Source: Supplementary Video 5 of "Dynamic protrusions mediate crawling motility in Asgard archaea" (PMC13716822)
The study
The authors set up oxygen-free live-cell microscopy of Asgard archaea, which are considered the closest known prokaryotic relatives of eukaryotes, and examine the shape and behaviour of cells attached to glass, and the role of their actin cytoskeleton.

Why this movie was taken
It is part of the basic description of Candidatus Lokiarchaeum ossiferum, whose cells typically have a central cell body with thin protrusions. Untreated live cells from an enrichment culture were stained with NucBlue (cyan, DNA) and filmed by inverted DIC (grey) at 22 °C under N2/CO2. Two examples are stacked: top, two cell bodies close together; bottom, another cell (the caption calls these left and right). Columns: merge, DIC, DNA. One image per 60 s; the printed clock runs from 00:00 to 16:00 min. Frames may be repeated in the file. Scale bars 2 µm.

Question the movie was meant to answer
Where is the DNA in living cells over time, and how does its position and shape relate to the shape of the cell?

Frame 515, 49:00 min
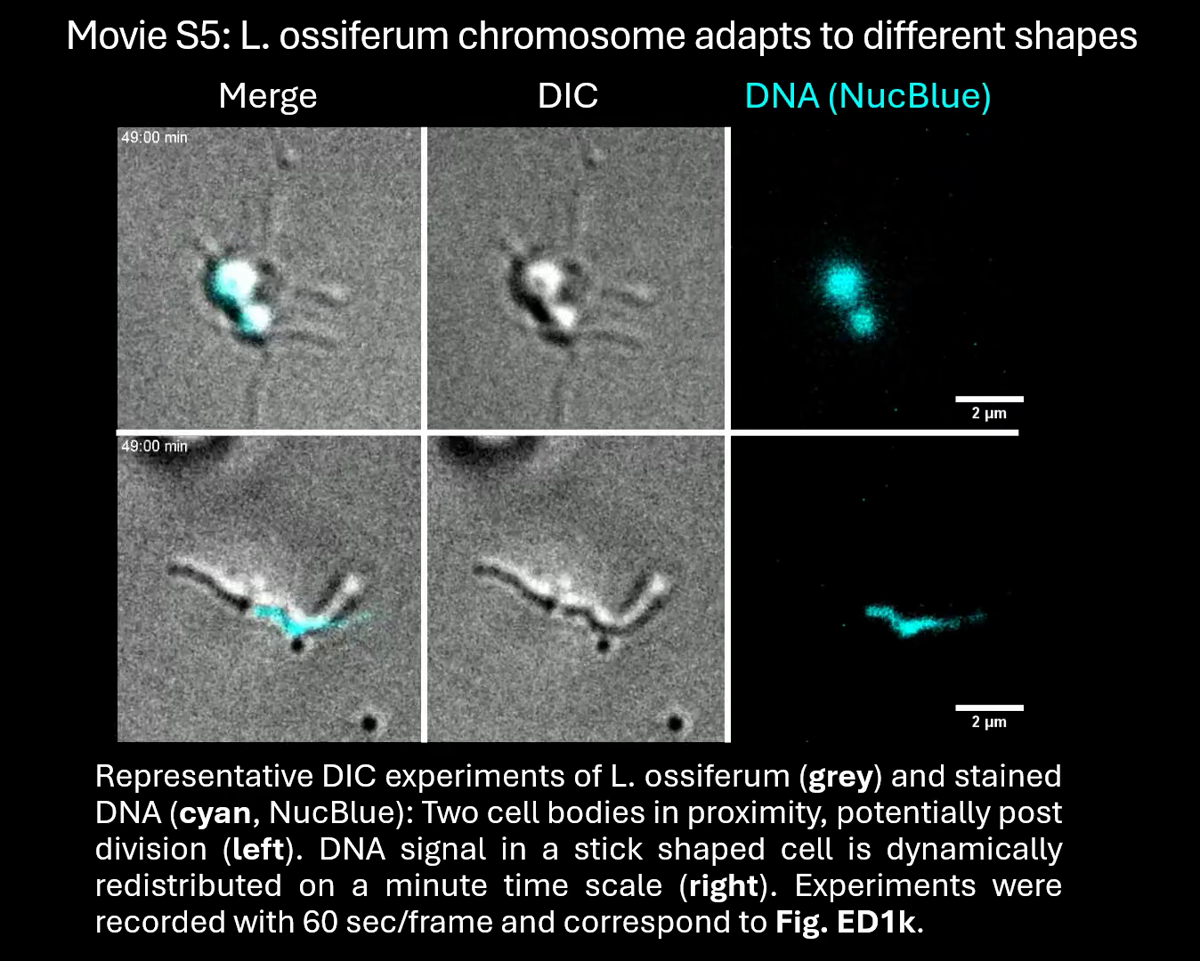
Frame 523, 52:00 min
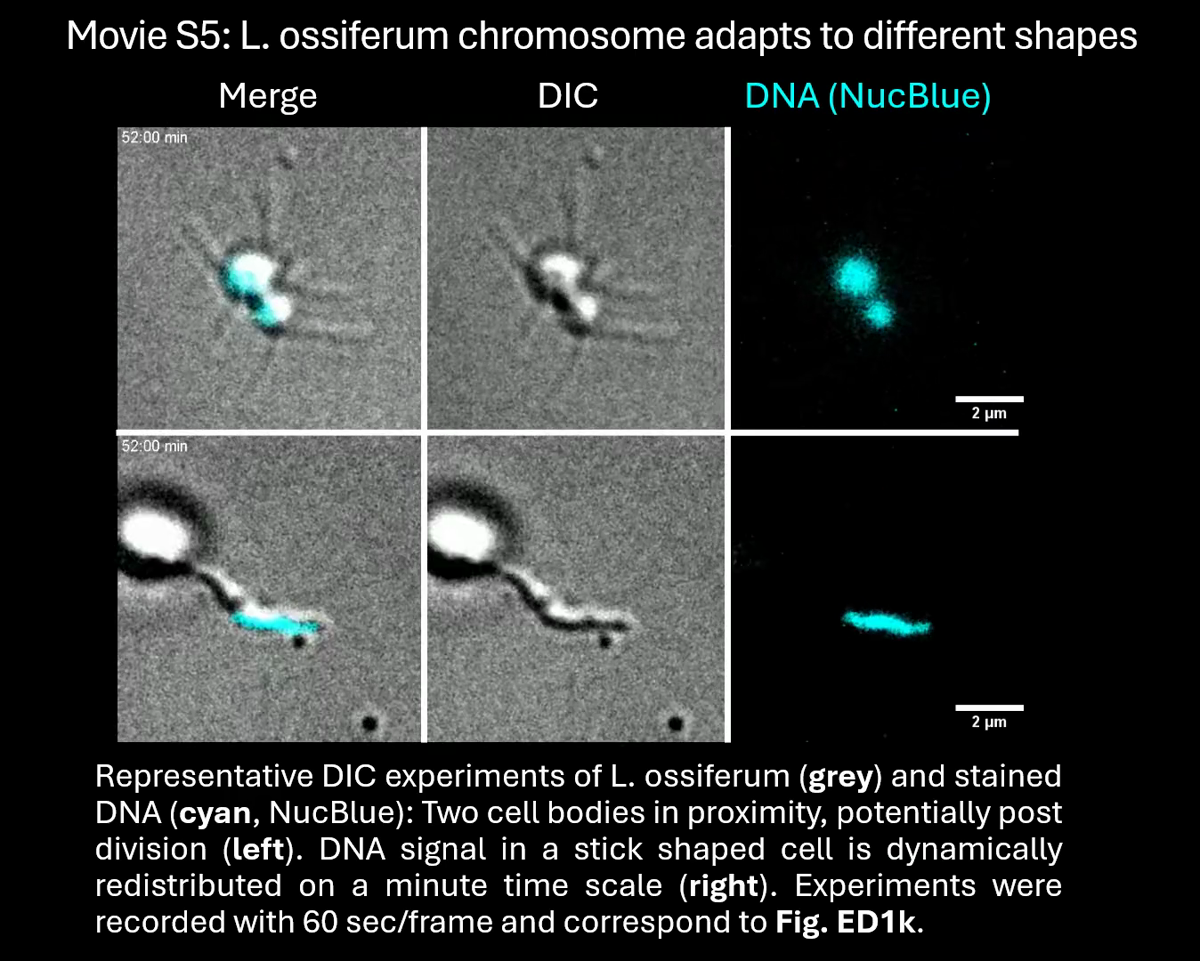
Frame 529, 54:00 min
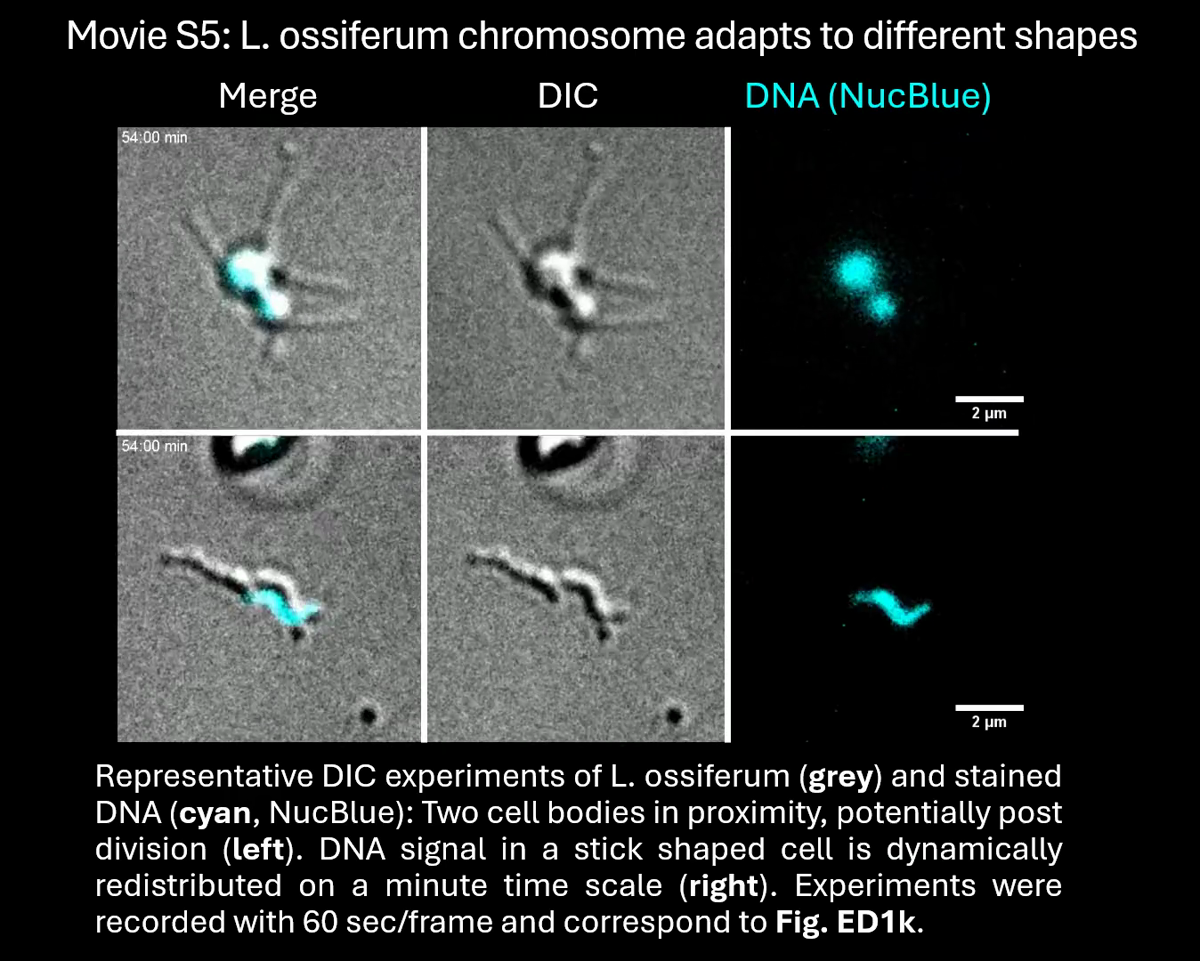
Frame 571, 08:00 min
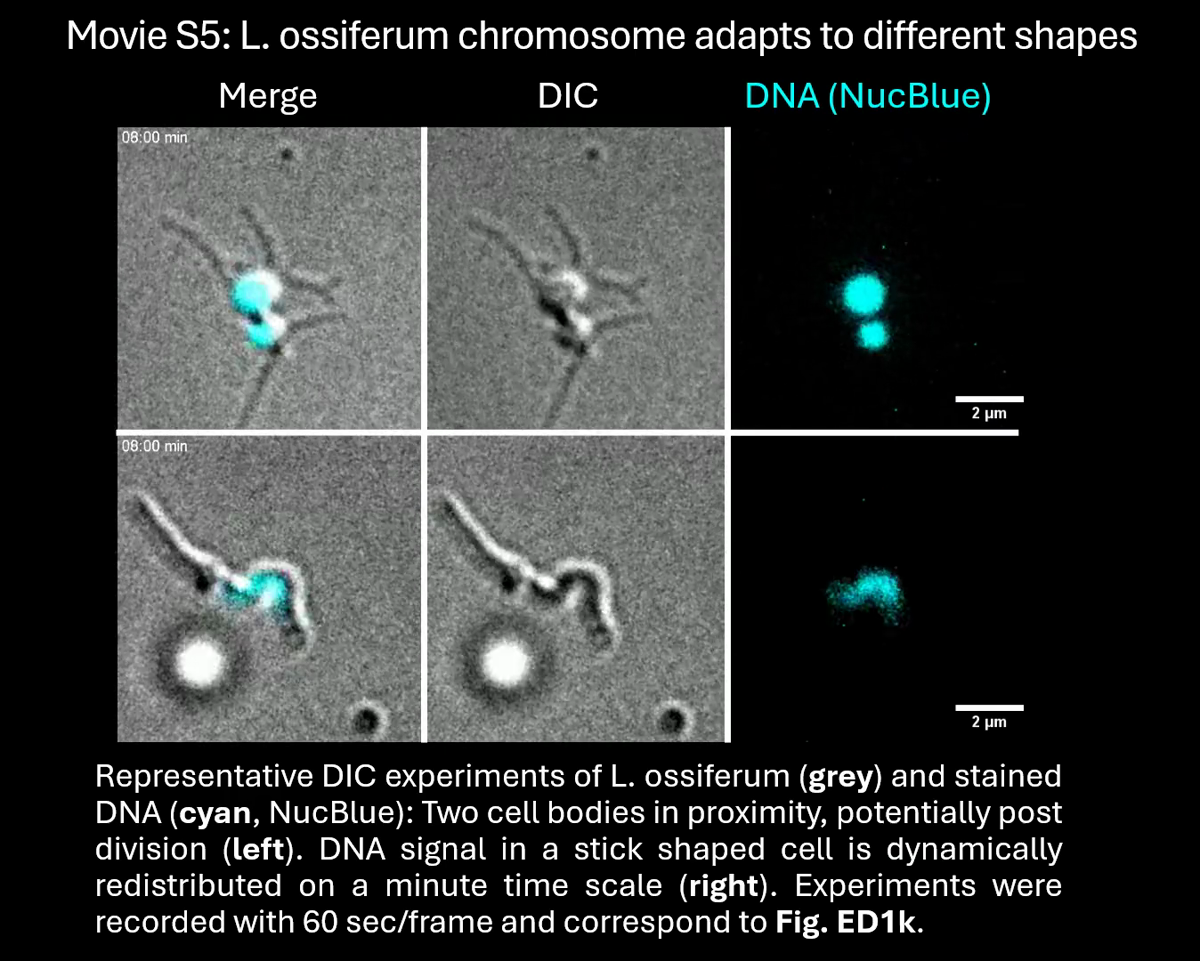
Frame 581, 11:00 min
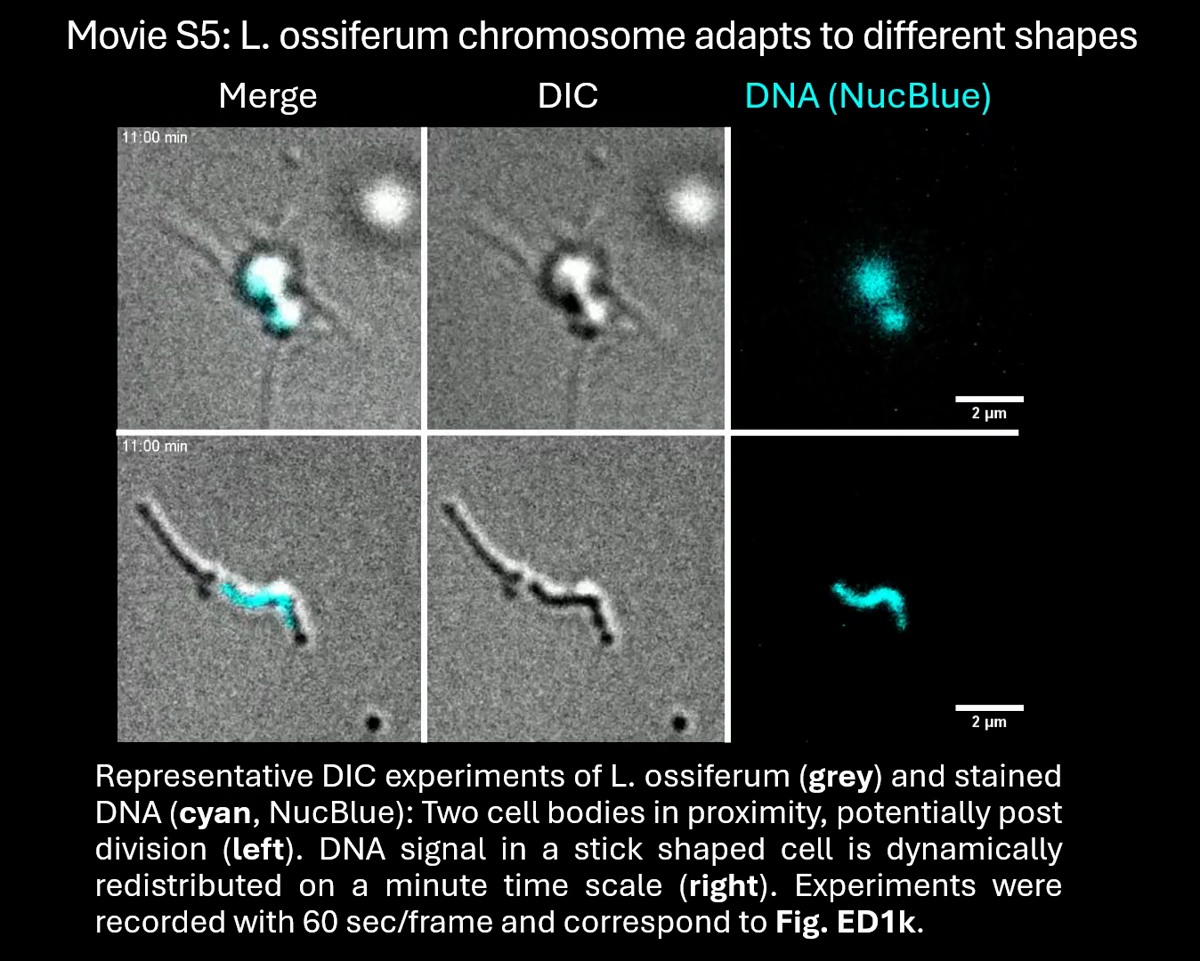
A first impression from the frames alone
Opposite arm grows past 5 µm while the DNA segment shortens and the chromosome thickens to a spindle, then both reverse. Seen: at about 3:00 the cell is a long smooth arm plus a short thick segment whose DNA is about 1.6 µm long and nearly 0.7 µm wide. By 3:04 the arm has lost more than 1 µm, and the segment buckles with its DNA drawn into a zigzag of about 3 µm. The DNA thickens as it shortens and stays sharp, so tilt alone is a poor explanation. Inference: the ends may share a limited pool of membrane and cytoplasm, so growth at one end mechanically deforms the chromosome at the other, perhaps at nearly constant chromosome volume.

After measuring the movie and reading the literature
Archaeal DNA briefly thickens; link to arm unproven
In one film of one Asgard archaeon the DNA once shortened and thickened into a spindle while the cell's opposite arm was at its longest, then stretched again, but over five hours DNA length did not measurably follow the length of that arm.

The test that would settle cause (3D, membrane and cytoplasm labels, perturbation) cannot be run here, and the whole-movie correlation came out against the proposed arm-chromosome link.

Seen, in 1 cell and 1 event: shortly before three hours the left arm grows to the panel edge, the DNA-bearing body becomes a smooth spindle, and by 3:04 it is long, thin and bent, with the DNA following the bends. DNA length falls from 3.0 to 1.5 µm and width rises from 0.47 to 0.76 µm, then returns to 3.0 and 0.43 µm. These are the 2 widest of 311 in-focus minutes. The DNA stays sharp and the DIC body widens from 0.72 to 0.87 µm, so tilt or focus is a poor explanation. The arm is cut by the panel, so its peak is a lower bound, and part of its growth is the DNA edge withdrawing along a contour of nearly steady length.

The reader proposed that the ends share a pool, so arm growth deforms the chromosome. Over 291 minutes left-arm and DNA length are not significantly related: detrended rho -0.12, p 0.087; minute changes -0.04, p 0.63; arm against DNA width 0.05. An added exchange of 0.15 µm per µm would give -0.31. DNA is 0.6 µm or wider in 6 minutes; the left arm is long in 3 of 6. Against my rejection: at minutes 35 and 66 another arm is out, and all-arm length against DNA length is negative before detrending (rho -0.32 to -0.38, p about 0.02), though not after. So a left-arm see-saw is not supported; a weak coupling to all arms, or a role in this event, remains open.

My reading is that the DNA takes the shape of the part of the cell that holds it. DNA length and width are anticorrelated throughout (rho -0.52, -0.50 without the event), partly by geometry. Against it: the distance from anchor to arm-body knob is constant while the DNA shortens, and DIC width is also high at 184-185, when DNA is thin, where bending spoils the measure. The DNA may first have withdrawn from a small right side-arm (inferred). Re-extension coincides with a knob slip of about 0.8 µm; that this causes it is untested. Clipping (41% of DNA pixels) prevents a volume test.

The paper already titles this movie 'chromosome adapts to different shapes' and reports constant total protrusion length, without DNA dimensions in the text read; its figure images were unavailable. None of 3 other movies opened has a stained stick-shaped cell. Confinement shaping a chromosome is known in E. coli. What is left is a measurement of a reported behaviour in one cell.

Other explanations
1. Shared pool, arm growth deforming the chromosome (the reader's). For: arm maximum and DNA minimum coincide in this 1 event; long left arm in 3 of 6 wide-DNA minutes; at minutes 35 and 66 another DNA-free arm is out, so a coupling to all arms is not excluded; total skeleton outside the DNA against DNA length is raw rho -0.32 to -0.38 (p 0.014-0.024), and right-end length against DNA length raw rho -0.27 to -0.31 (p 0.024-0.035; not tested detrended); the paper reports constant total protrusion length. Against: left arm vs DNA length over 291 minutes, raw rho 0.06 (p 0.86), detrended -0.12 (p 0.087), minute changes -0.04 (p 0.63); arm vs width 0.05 (p 0.43); no sub-period significant, lowest p 0.071. The all-arm relation falls to -0.07 to -0.12 detrended and -0.02 to -0.08 for changes. Adding 0.15 µm of arm exchange per µm DNA would give -0.31, full exchange -0.78. Of 30 shortest-DNA minutes the mean arm percentile is 0.44; of 15 longest-arm minutes 4 have short DNA, 3 of them this event. Likelihood as a general left-arm rule 0.05; as a contribution to this event 0.25; weak coupling to all arms 0.2.
2. Knob/attachment slip as trigger of re-extension. For: anchor fixed, knob moves about 0.8 µm in the same minute (181-182) as DNA re-extends. Against: does not explain the shortening; landmarks by hand; 1 event. About 0.4.
3. Tilt or focus. For: dim DNA at 179, 2D data only. Against: DNA and body wider and sharp at 180-181. About 0.1.
4. Bookkeeping from measuring the arm at the DNA edge: about 0.6 as a partial contributor.

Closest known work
Nearest, opened: PMC13716822, this movie's own paper; same behaviour in words (DNA adapts to shape, membrane redistributed among protrusions). Left over as new: only numbers for one cell and a null for left-arm coupling.
PMC9834061 (opened by passages): fixed and cryo-ET L. ossiferum with DNA and Lokiactin stain; static.
PMC8776820 (opened by passages): one condensed DNA spot apart from ribosomes in fixed Loki/Heimdall cells; no dynamics.
PMC10020239 (opened by passages): chromosome becomes toroidal in drug-widened E. coli; same idea that confinement shapes the chromosome, different organism and timescale. It cites Wu et al. 2019 (PMC7050463) on cell-boundary confinement; not available when I tried.
PMC6522522 and PMC12548468: abstract openings only, not opened.

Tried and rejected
First DNA measurement sometimes picked the scale bar; masked and redone in a check. First overlay was about 26 px off; corrected by maximising overlap, which by construction makes DNA lie inside the body on average. Strict blob filter left 191 minutes and dropped most event minutes; loosened to 291, same null; the looser set still includes some minutes with arms cut by the panel edge, and without them (265 minutes) detrended rho is -0.11, p 0.14. Constant volume: log slope of width on length -0.42 (about -0.5 expected), but -0.65 after blur correction, and event volume 1.7-2.6 times the median: not supported, and not firmly testable with clipping. Raw all-arm correlation (p about 0.02) does not survive detrending; I read it as slow drift or bookkeeping, without proof. Minimum-cost contours (2.1-3.1 µm in 175-181) jump between paths, so straight distances were used. The file requested as Video 8 displayed frames titled Movie S3. Not run: 3D, membrane or cytoplasm labels, actin inhibition with DNA stain; no such data in the movies opened.

